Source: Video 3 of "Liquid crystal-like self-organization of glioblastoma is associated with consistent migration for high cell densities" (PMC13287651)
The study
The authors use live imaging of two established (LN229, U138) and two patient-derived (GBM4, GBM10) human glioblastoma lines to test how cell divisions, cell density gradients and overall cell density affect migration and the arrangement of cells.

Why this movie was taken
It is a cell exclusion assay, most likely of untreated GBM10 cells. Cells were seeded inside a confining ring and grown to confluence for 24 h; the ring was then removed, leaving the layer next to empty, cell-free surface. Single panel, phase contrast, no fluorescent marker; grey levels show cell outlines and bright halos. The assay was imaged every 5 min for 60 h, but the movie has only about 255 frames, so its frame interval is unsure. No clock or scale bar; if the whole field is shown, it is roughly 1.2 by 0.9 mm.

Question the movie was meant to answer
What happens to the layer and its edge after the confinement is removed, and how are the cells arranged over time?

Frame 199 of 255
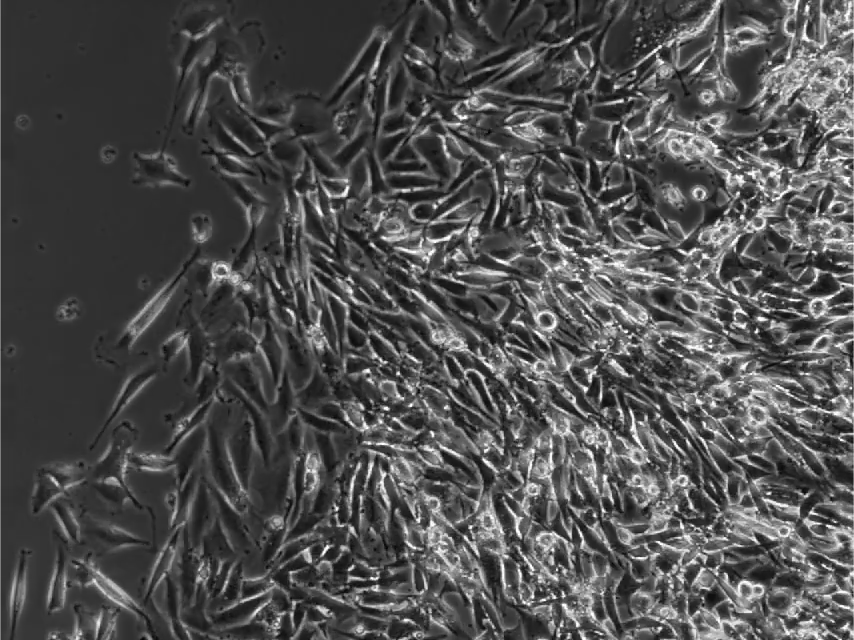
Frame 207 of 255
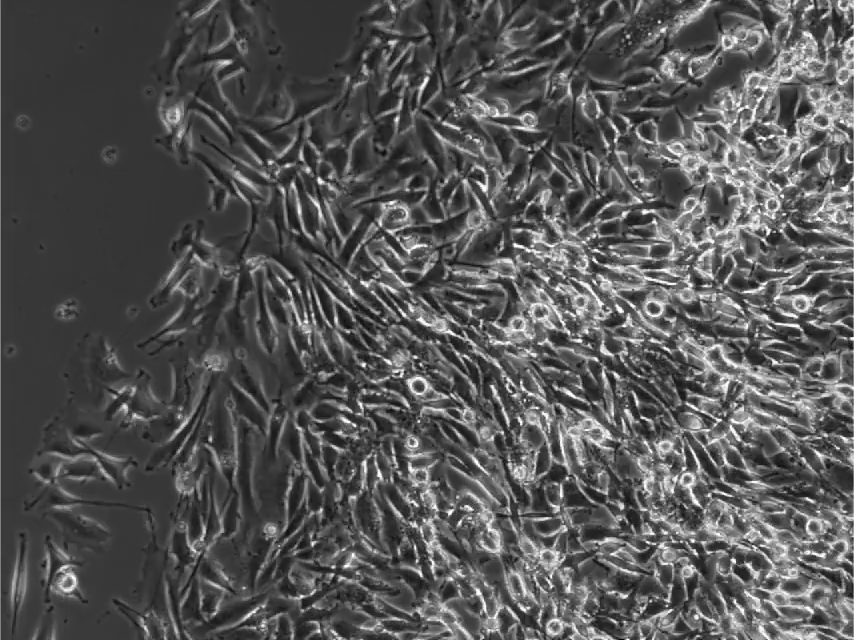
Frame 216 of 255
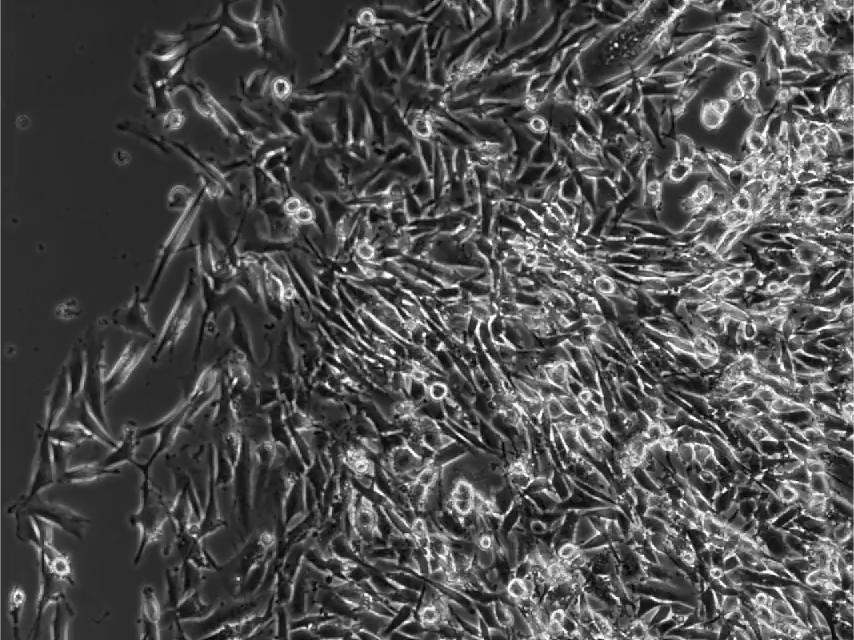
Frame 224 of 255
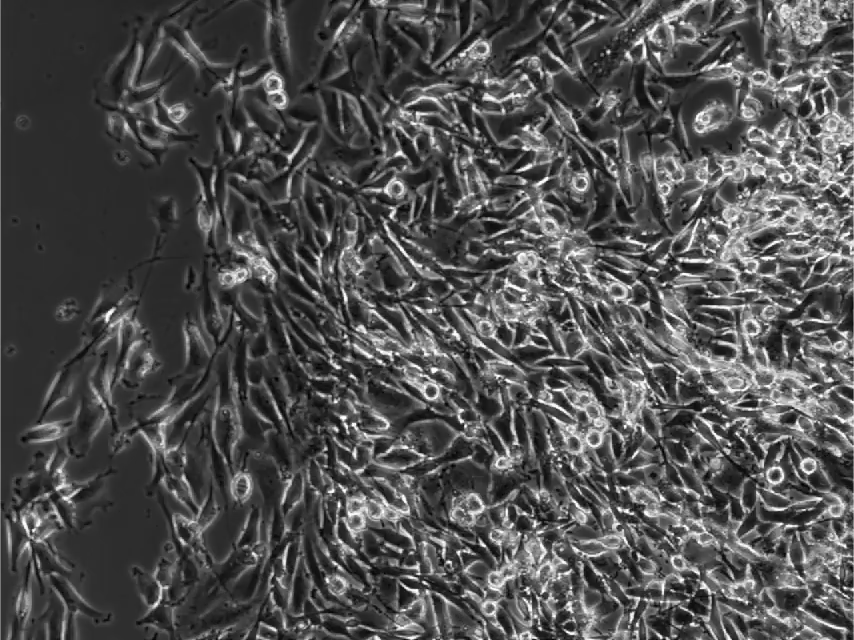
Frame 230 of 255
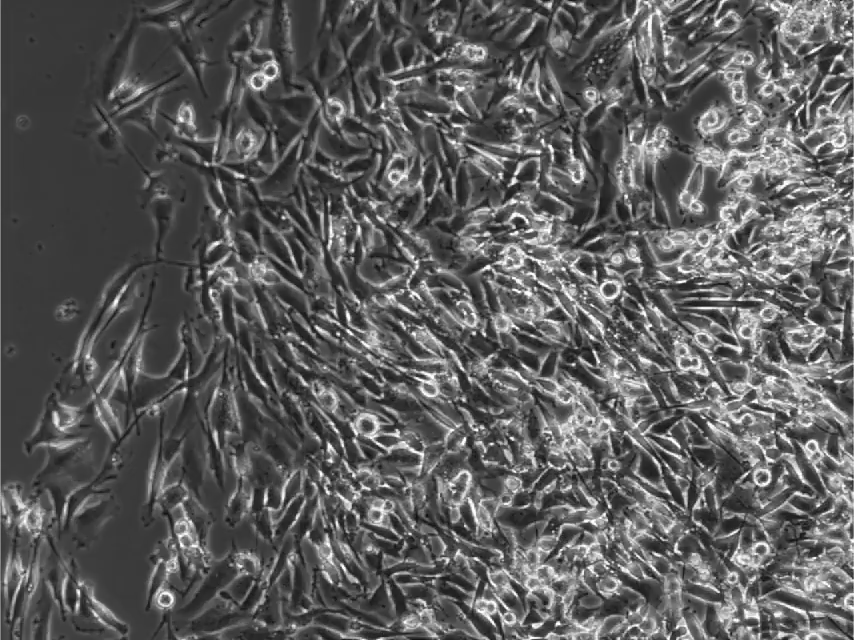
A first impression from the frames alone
A compact, rounded cell state appears beside the interior opening and spreads until it meets the spindle cells at a fairly sharp border. Seen: by about 204-211 the deeper rim of the opening is packed with small, bright, rounded cells, while cells on its front side stay dark, long and aligned. By 233-255 a broad band at the rear is compact and poorly aligned. The change from one state to the other spans only a few cell widths in places. Known: crowding can make cells compact, thick or multilayered, and active layers can separate into ordered and disordered regions. Inference: this could be a density-driven change of state that starts locally and spreads, rather than a uniform effect of crowding or ageing medium. The notes mention compact cells but not a moving border. Drift of already rounded cells into view and stacking of cells are alternatives.

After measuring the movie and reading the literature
Crowded tumour cells round up behind the front
In one movie of a spreading layer of brain-tumour cells, the cells far behind the front gradually lose their shared direction and look smaller and brighter; the change starts in at least two places, and no moving border could be shown.

What the claim needs but could not get comes first. No spindle cell was followed through a change of shape (0 cells), no reliable cell count or shape was obtained, and there is no height map or fresh-medium control. Cause and mechanism are therefore untested.

What is seen, in one field, is a real change of organisation behind the advancing edge. Frontal spindle cells keep or gain common alignment, while cells furthest back become compact, bright and poorly aligned. Coherence at the far right falls from 0.45-0.50 at frame 101 to about 0.25, against 0.51-0.56 in the frontal zone at the end. Bright-halo fraction in the upper right triples. Saturation is negligible and outlines stay crisp.

The bolder claim, a state starting at the opening and spreading behind a sharp moving border, is not supported. The change begins by frames 150-180 in a patch at the field edge, with a second early patch at the bottom. Beside the opening a brightness step beats a line in 10 of 10 masked fits from frame 206, but a coherence step is clear in only 3 of 7, and over full height a line wins 7 of 7 for brightness and 5 of 7 for coherence. The step centre wanders between 685 and 729 px in frames 204-252; its slope, -0.24 px/frame (-1.41 to +0.27), matches tissue drift. Counting against a fixed border, fits from frame 190 give -1.6 px/frame, though they include points where the step was not localised. Pooled values are not bimodal. The edge is best read as the rim of a gap. The right margin does turn compact downwards over frames 206-254, but lower blocks change at about the same time.

Part of this recurs in 2 of 5 other movies, MOESM5 and MOESM8, and not clearly in MOESM1, MOESM2 or MOESM4. File labels look doubtful, so the mitomycin label is not used as a causal test.

The source paper reports shrinking cell size away from the front and ties it to proliferation; the images of Figs S6, S8 and S9 remain unseen. The nearest opened paper has fibroblast layers turning from spindle to compact with an elongated boundary. Crowding with some piling up remains the best explanation, although the one crude density proxy fell slightly, 34 to 29. What is left as new is one further example of a known kind.

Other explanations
(1) A switch of state that nucleates by the opening and spreads as a front (about 6%). For: local step in brightness (10 of 10 masked fits from frame 206); at the right edge y=240-400 loses alignment after the top (0.42-0.47 at frames 198-206 to 0.17-0.18 at 254); all-fit slope of -1.6 px/frame. Against: bootstrap slope includes zero and equals tissue drift, separate early patches, lower right blocks falling at about frames 214-222, no pooled bimodality.
(2) Compact cells drifting in from outside (main cause about 10%; contributor about 40%). For: the first patch touches the field edges and tissue flows left. Against: -0.24 px/frame is only about 12 px in 50 frames, while more than 150 px of right margin changes.
(3) Stacked, extruded or dying cells on top (main cause about 12%; contributor about 45%). For: bright overlapping outlines and floating clusters in the opening. Untestable without height data.
(4) Ageing medium (about 5%). Against: the frontal zone stays spindle-shaped and ordered. Untestable here.
(5) Focus or illumination (about 2%). Against: crisp outlines, regional effect.

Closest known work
Nearest opened: PMC8478414 (passages). Rat embryonic fibroblast monolayers go from spindle to more compact between 24 and 48 h, while boundary cells stay more elongated and radially aligned. Same: compact interior, elongated edge, change in time. Differs: fixed circular patterns and fibroblasts, no expanding front or opening. Left as new: only that 1 expanding glioblastoma field does something similar, with a local step beside a persistent opening.
PMC13287651 (source, opened): same assay; cell size falls with distance from the front; rear loss of alignment not described in the parts read.
PMC9818602 (passages): same group, astrocytes and LN229/U138; density and tension in jamming; shape index of controls nearly constant; no spatial zone.
PMC10019763 (abstract only): myoblast sheets form an ordered second layer; relevant to stacking.
PMC11923915 (abstract only): dense neural progenitors stay nematic without jamming; a contrast.

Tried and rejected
Dark-body segmentation for aspect ratio: rejected, caught only a small minority of cells; its medians showed no clear rear rounding. Closed-ring detector: rejected as a rounding measure. Dark-minimum density: crude, slightly against crowding. Automatic distance-from-front profile: flat in the main movie at frame 255 (coherence 0.36-0.40, bright 0.14-0.15); it counts against the reading at face value, but it failed its positive control, since the rear is plainly visible there, probably because interior openings count as empty surface. Block matching: correlation falls to about 0.6 at the late rear, so flow is a window average only. Following single cells through conversion: 0 followed.

